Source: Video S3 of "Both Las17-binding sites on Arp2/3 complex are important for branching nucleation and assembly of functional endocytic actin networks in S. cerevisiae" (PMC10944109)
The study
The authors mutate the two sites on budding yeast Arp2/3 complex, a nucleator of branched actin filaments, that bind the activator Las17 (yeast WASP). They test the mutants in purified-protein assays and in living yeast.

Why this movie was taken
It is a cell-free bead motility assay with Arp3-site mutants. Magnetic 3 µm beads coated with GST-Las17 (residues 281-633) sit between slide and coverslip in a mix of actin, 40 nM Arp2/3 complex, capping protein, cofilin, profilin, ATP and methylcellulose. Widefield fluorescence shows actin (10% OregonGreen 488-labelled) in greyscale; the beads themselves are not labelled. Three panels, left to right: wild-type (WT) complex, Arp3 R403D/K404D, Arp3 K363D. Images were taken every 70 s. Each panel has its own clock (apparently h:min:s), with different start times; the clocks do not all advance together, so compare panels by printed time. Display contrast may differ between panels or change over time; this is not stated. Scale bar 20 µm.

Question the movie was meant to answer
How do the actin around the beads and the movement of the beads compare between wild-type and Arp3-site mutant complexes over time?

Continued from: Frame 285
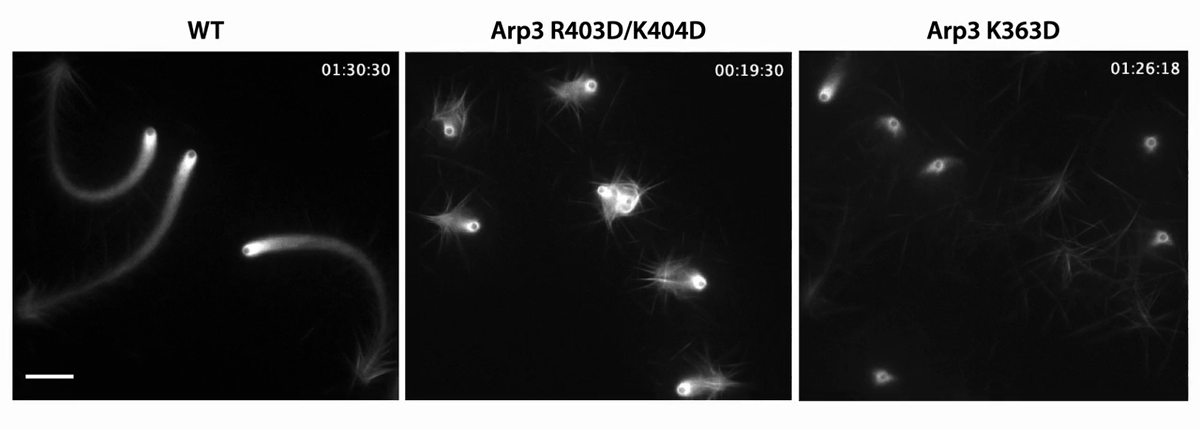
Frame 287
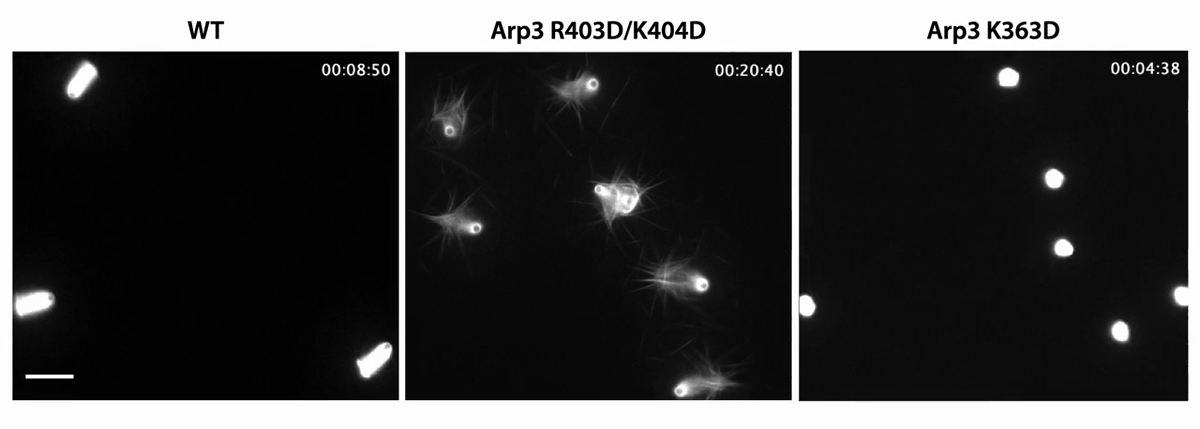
R403D/K404D complex still drives several beads, but unequally, over the only new interval here (19:30 to 20:40). Four single beads and the one emerging from the pair's shell shift about 1 µm, close to the measuring limit but consistent with about 1 µm/min. The bead held in the claw of bundles does not measurably move although actin still rims it. Beads lacking Arp2/3 complex, in a companion movie, are rimmed and immobile too, so the rim need not mean pushing network; either the bundles hold this bead or its branching is too weak or too even to push. Plumes dim together across the panel, which a contrast or focus change could explain as well as disassembly.

Wild-type and K363D restart at 8:50 and 4:38, so their compact networks are a replay. Against 1:26:18, K363D asters lie about 5–7 µm from three original shells and about 13 µm from two more. Each sits where a tail began, so bundles grew from early networks that have since shifted somewhat.

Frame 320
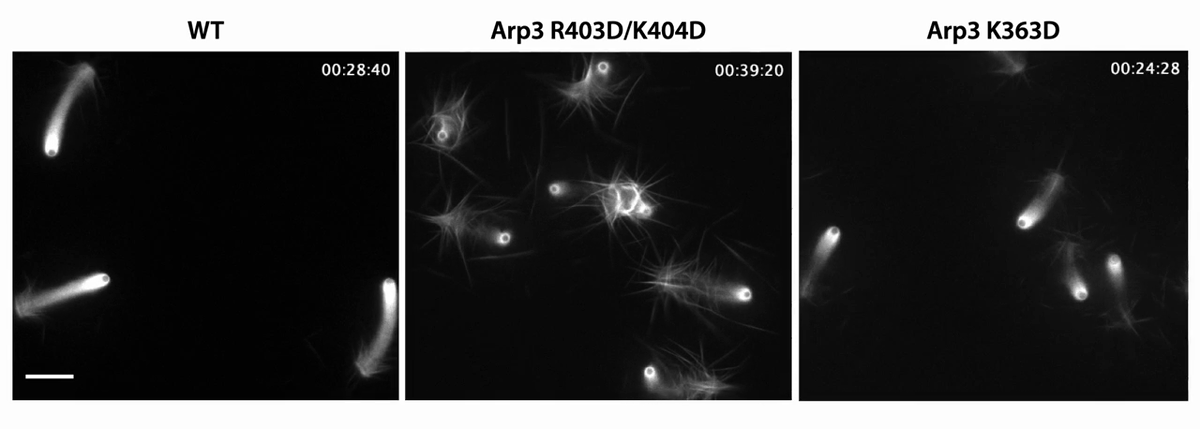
Wild-type complex adds fresh network behind each bead and lets the older tail thin: beads advance about 24–27 µm in this replayed 19 min 50 s (1.2–1.3 µm/min). At 28:40 actin is brightest over roughly the last 10 µm, or about 8 min of growth, and fades toward a sparsely splayed origin. Because this gradient lies within one frame, it does not depend on contrast changes between frames and fits age-dependent disassembly, probably by cofilin.

R403D/K404D beads again diverge over 18 min 40 s. The first bead to leave the touching pair's shell moves steadily for about 19 µm, near 1 µm/min, and its partner reaches the shell's edge by 39:20. The bead in the claw of bundles drifts only about 3–4 µm, so confinement probably causes part of the slowness, although free beads trail faint tails.

K363D shells have all become tails by 8:08, and four beads shift about 20–33 µm by 24:28, matching wild-type pace. Their bright segments look shorter and give way to spikes, suggesting sparser or faster-lost network before speed suffers.

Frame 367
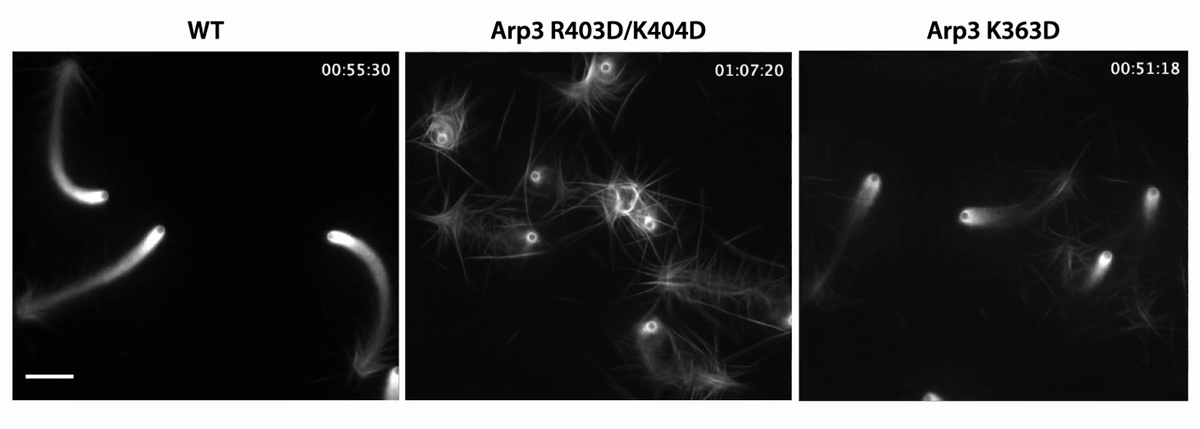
Wild-type complex keeps thrust steady even while beads steer, whereas R403D/K404D complex loses thrust on most beads that are already free. Wild-type beads travel about 32–34 µm in 26 min 50 s (1.2–1.3 µm/min). Two turn through broad arcs and their tails stay tight, so asymmetric branching around the bead probably redirects force without weakening it.

Over 28 min, the R403D/K404D bead that had run straight out of the pair's shell covers only about 10 µm, down from near 1 to roughly 0.4 µm/min. Another holds 0.8–1.0 µm/min until about 1:01, then slows to about 0.3 as its bright tail dwindles to a ring and faint plume. A third keeps nearly 1 µm/min along a trail bristling with bundles until it leaves the field near 1:02–1:06. Decline in freed beads points to failing network assembly more than to trapping, which still fits the clawed bead (about 1.5 µm), but its timing differs from bead to bead. The pair's second bead clears the shell within a few minutes and then creeps.

K363D beads cover about 23–32 µm, and the hooking bead slows at its turn, then recovers. Their older tails fade, so propulsion probably needs only the recent network.

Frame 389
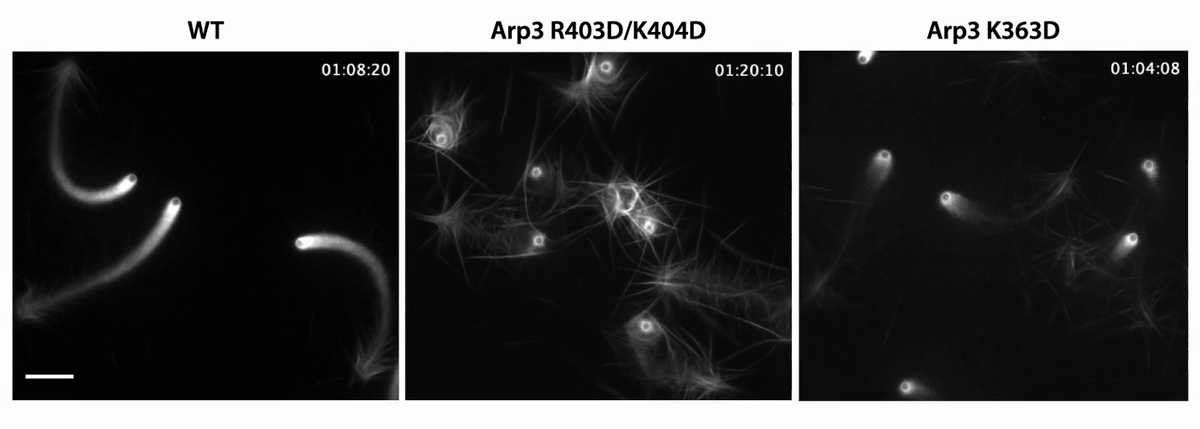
Wild-type complex holds thrust, K363D complex nearly matches it with a shorter tail, and R403D/K404D complex has almost stopped on the beads still in view. Over 12 min 50 s, wild-type beads each advance about 14–15 µm (1.1 µm/min), with their tails still traceable to their origins.

K363D beads cover about 11–13.5 µm (0.9–1.05 µm/min) at a similar printed age, yet their bright actin shrinks to short plumes. At similar speeds, tail length partly reports how long network stays detectable, so K363D probably builds sparser network or loses it sooner; in other reconstituted tails, sparser networks are dismantled by cofilin at shorter lengths while growth rate is unaffected (PMC6417862). Force needs only the youngest network, so speed can outlast tail mass. A bead arriving with bright actin again argues against uniform actin depletion.

R403D/K404D beads that have left their shells creep only about 1.5–3.5 µm, and the caged ones barely move. Many carry an almost even actin ring. It could be network pushing equally on all sides, or actin merely held by Las17, since beads lacking Arp2/3 complex in a companion movie show such rings without moving. The bundles hardly change over the same period, so they turn over slowly, perhaps because packed filaments resist disassembly.

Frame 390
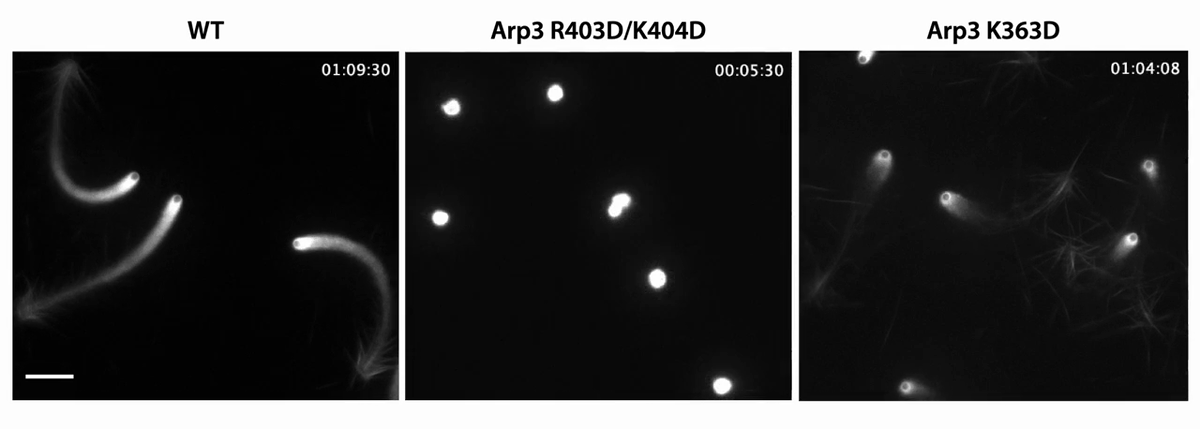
Wild-type complex adds one more step of steady propulsion: each bead moves about 1 µm in 70 s, near the measuring limit but matching its long-run pace, while the older tail stays in place. K363D is on the same time point. R403D/K404D has restarted at its 5:30 shells, so the loss of spikes is a replay, not disassembly.

The restart refines where R403D/K404D's bundles arise. At 1:20:10, the empty rings lie about 4 µm from the touching pair's shells, asters lie about 2–4 µm from three single shells and roughly 13 µm from a fourth, and the spiky cage stretches from its shell's site to a bead that began some 14 µm away. Bundles also line the trail of the bead that left the field, up to about 50 µm from its shell. Most asters therefore mark where shells ruptured, but poorly branched network probably keeps producing bundles while a bead travels; drift of early network may add to the displaced aster. The caged bead's shell already bulges at 5:30, consistent with its early rupture.

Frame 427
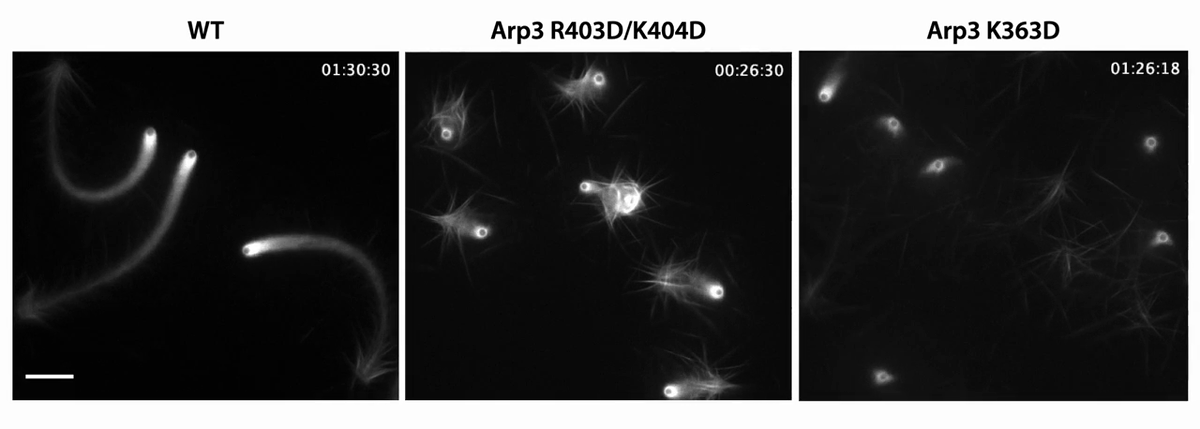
Wild-type complex keeps thrust coherent but slows with age, and R403D/K404D's early limit looks like release from the first network as much as assembly. Wild-type beads each advance about 20–22 µm in 21 min, about 1 µm/min, against 1.3–1.4 µm/min when young. The decline is gradual, probably from falling polymerisable actin or ATP, which limit bead motility in closed reconstitutions (PMC10152149).

From 5:30 to 26:30, the fastest R403D/K404D bead covers about 26 µm (1.2 µm/min), close to young wild-type beads; other freed singles cover 18–21 µm. The first bead leaving the pair's shell moves at about 0.7 µm/min while leaving and 1.1 once clear, while the clawed one manages 11–12 µm, mostly by 12:30. Bundled debris therefore probably acts as a brake.

K363D's tailed bead holds about 1 µm/min, but tail-poor beads cover only 10–15 µm in 22 min. Two lose nearly half their speed, while another pauses then recovers. Local network state, beyond shared chamber ageing, probably sets thrust.

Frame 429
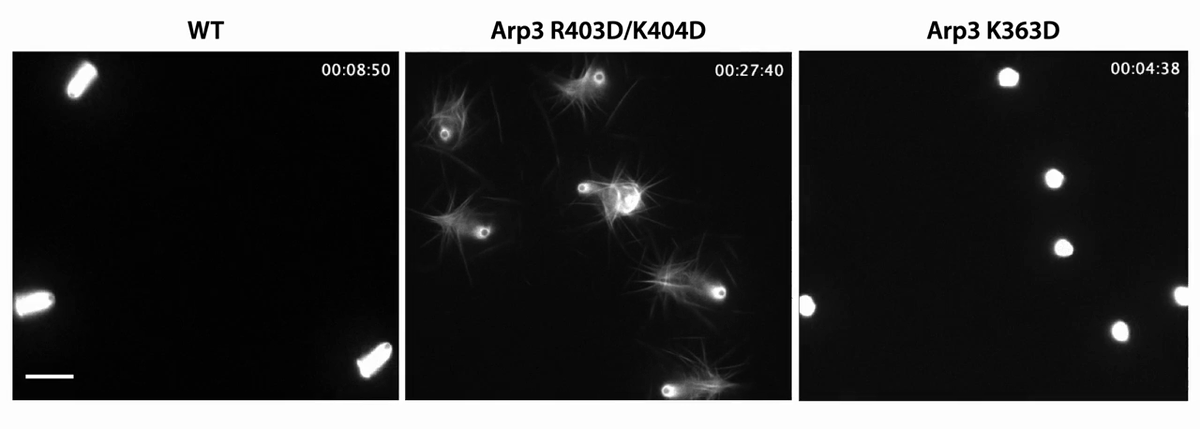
R403D/K404D complex keeps its freed beads moving in the one new step, 26:30 to 27:40. The singles away from bundles and the bead that left the pair's shell each shift about 1 µm, mostly away from their bundles, near the measuring limit but consistent with about 0.9 µm/min. The clawed bead shifts by about half a micron, too little to tell slowing from pinning. The pair's shell still holds its second bead, and the spiky bundles persist unchanged.

Wild-type and K363D restart, so their compact networks are not collapse. The restart does qualify the statement that wild-type tails stay in place: one tail's splayed old end at 1:30:30 lies roughly 9 µm from its 8:50 network, whereas the other two end close to theirs. Old network can therefore apparently drift, perhaps pushed or bent by tail growth. Similar drift could explain the displaced mutant aster, although it cannot account for bundles spread along a bead's whole trail.

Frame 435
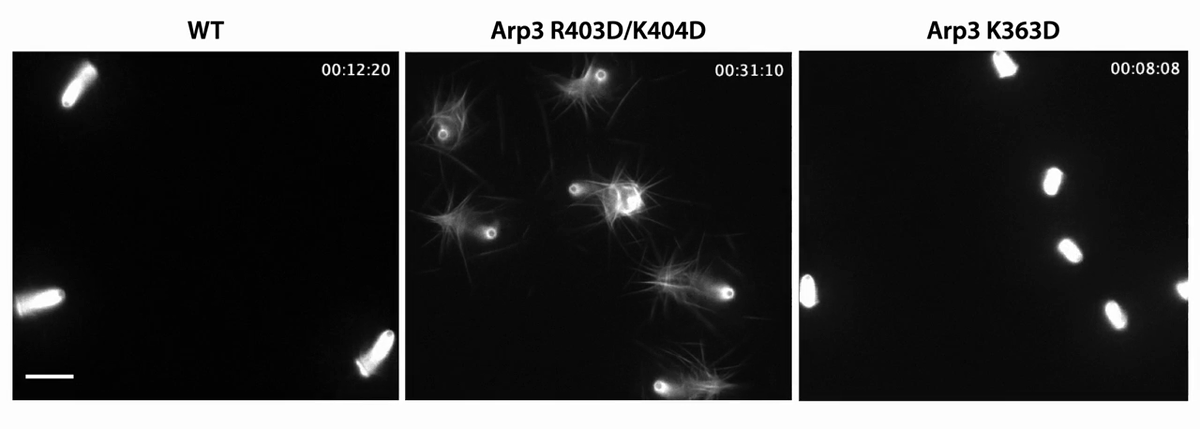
K363D complex turns its shells into compact tails by smooth, continuous elongation, with no visible spikes, although saturated signal could hide faint ones. The shells I called tailless at 4:38 are already slightly angular, and they lengthen from 5:48 on. R403D/K404D shells are still mostly compact at 6:40, so K363D probably breaks symmetry no later, if the clocks share a zero.

Three K363D networks clear of the field edges each gain about 4–5 µm by 8:08 (1.1–1.4 µm/min), matching the wild-type beads' 4–5 µm advance in the same 3.5 min. Wild-type old ends stay nearly fixed, but at least one K363D network's rear shifts as its front advances, so new growth is not simply pushing off an anchored network. Weaker anchoring or local drift could explain that.

From 27:40 to 31:10, four freed R403D/K404D beads cover about 3–4 µm (0.9–1.1 µm/min). The clawed bead and another beside its bundles move 1 µm or less, again pointing to local braking.

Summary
Las17 on each bead activates Arp2/3 complex to nucleate branches. In related reconstituted systems, growth at the surface stresses an actin shell until it breaks, and the network then pushes from one side. Wild-type complex has passed this step by 8:50. Its three beads keep coherent tails and curve without losing thrust, slowing gradually from about 1.3–1.4 to 0.9–1.0 µm/min by 1:30:30, with tails traceable for roughly 103–107 µm. R403D/K404D complex makes compact shells (5:30) that open between about 6:40 and 9:00. Several beads then move at 0.7–1.2 µm/min, but spiky bundles spread from shells and along tails, and tails stay faint. One bead leaves the field near 1:02–1:06 still at about 0.8 µm/min; the others nearly stop at different times by 1:07–1:20. K363D shells become compact tails by 8:08 and beads move at near wild-type speed until about 1:05. Their tails are already shorter by then, shrink to plumes and rings by 1:11–1:19, and many beads slow. Tails fade with distance from the bead, consistent with cofilin-assisted disassembly. The restarts are replays.

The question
Wild-type complex gives continuous tails and sustained motion. R403D/K404D gives a loose, spiky network and uneven propulsion that fails on most beads, seen at 31:10, 1:07:20 and 1:20:10. K363D is intermediate: its early motility is near normal (8:08, 51:18), but tails and then speed decline (1:11:08, 1:19:18). Neither mutation abolishes assembly or symmetry breaking; beads without Arp2/3 complex, in a companion movie, make only actin rims and spikes and do not move. The movie answers the question clearly for network shape and persistence of motion, but only partly for actin amount, symmetry-breaking time and mechanism. Early signal is saturated, contrast may change, starts differ, and each complex has one field with few beads. The mutant fields hold more beads, so local actin depletion could contribute. Weaker Las17-driven branching is inferred, not measured.

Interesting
1. R403D/K404D networks produce spiky bundles that outlast propulsion, and K363D and wild-type tail origins splay too. Beads with no Arp2/3 complex grow similar spikes, so sparse branching may simply expose filaments that Las17 can nucleate by itself (PMC5026357), or long filaments that escape capping, bundled by methylcellulose. The pattern is clear; the cause is moderately likely. Test by titrating wild-type Arp2/3 complex, capping protein and methylcellulose, and imaging labelled Arp2/3 complex with actin.

2. K363D beads lose much of their tail before most of their speed, so only young network may be needed for force. Within single frames at about 51 min, K363D tail signal falls e-fold over roughly 6–9 µm, against about 17–25 µm for wild type at similar speed, a comparison that does not depend on brightness scaling if the display is linear. Branching could be sparser or disassembly faster; sparser networks reach shorter lengths under cofilin (PMC6417862). Confidence is moderate. Test with fixed exposure, cofilin titration and the Arp2/3-to-actin ratio along tails.

3. Nearly stalled R403D/K404D beads keep actin rings, while some beads speed up on leaving a shell. Symmetric assembly and bundle drag may both limit thrust, but similar rings form without Arp2/3 complex, so they may be actin held by Las17 rather than pushing network. Confidence is low to moderate. Test by adding second-colour actin late, photobleaching the rings, or severing bundles with a laser.

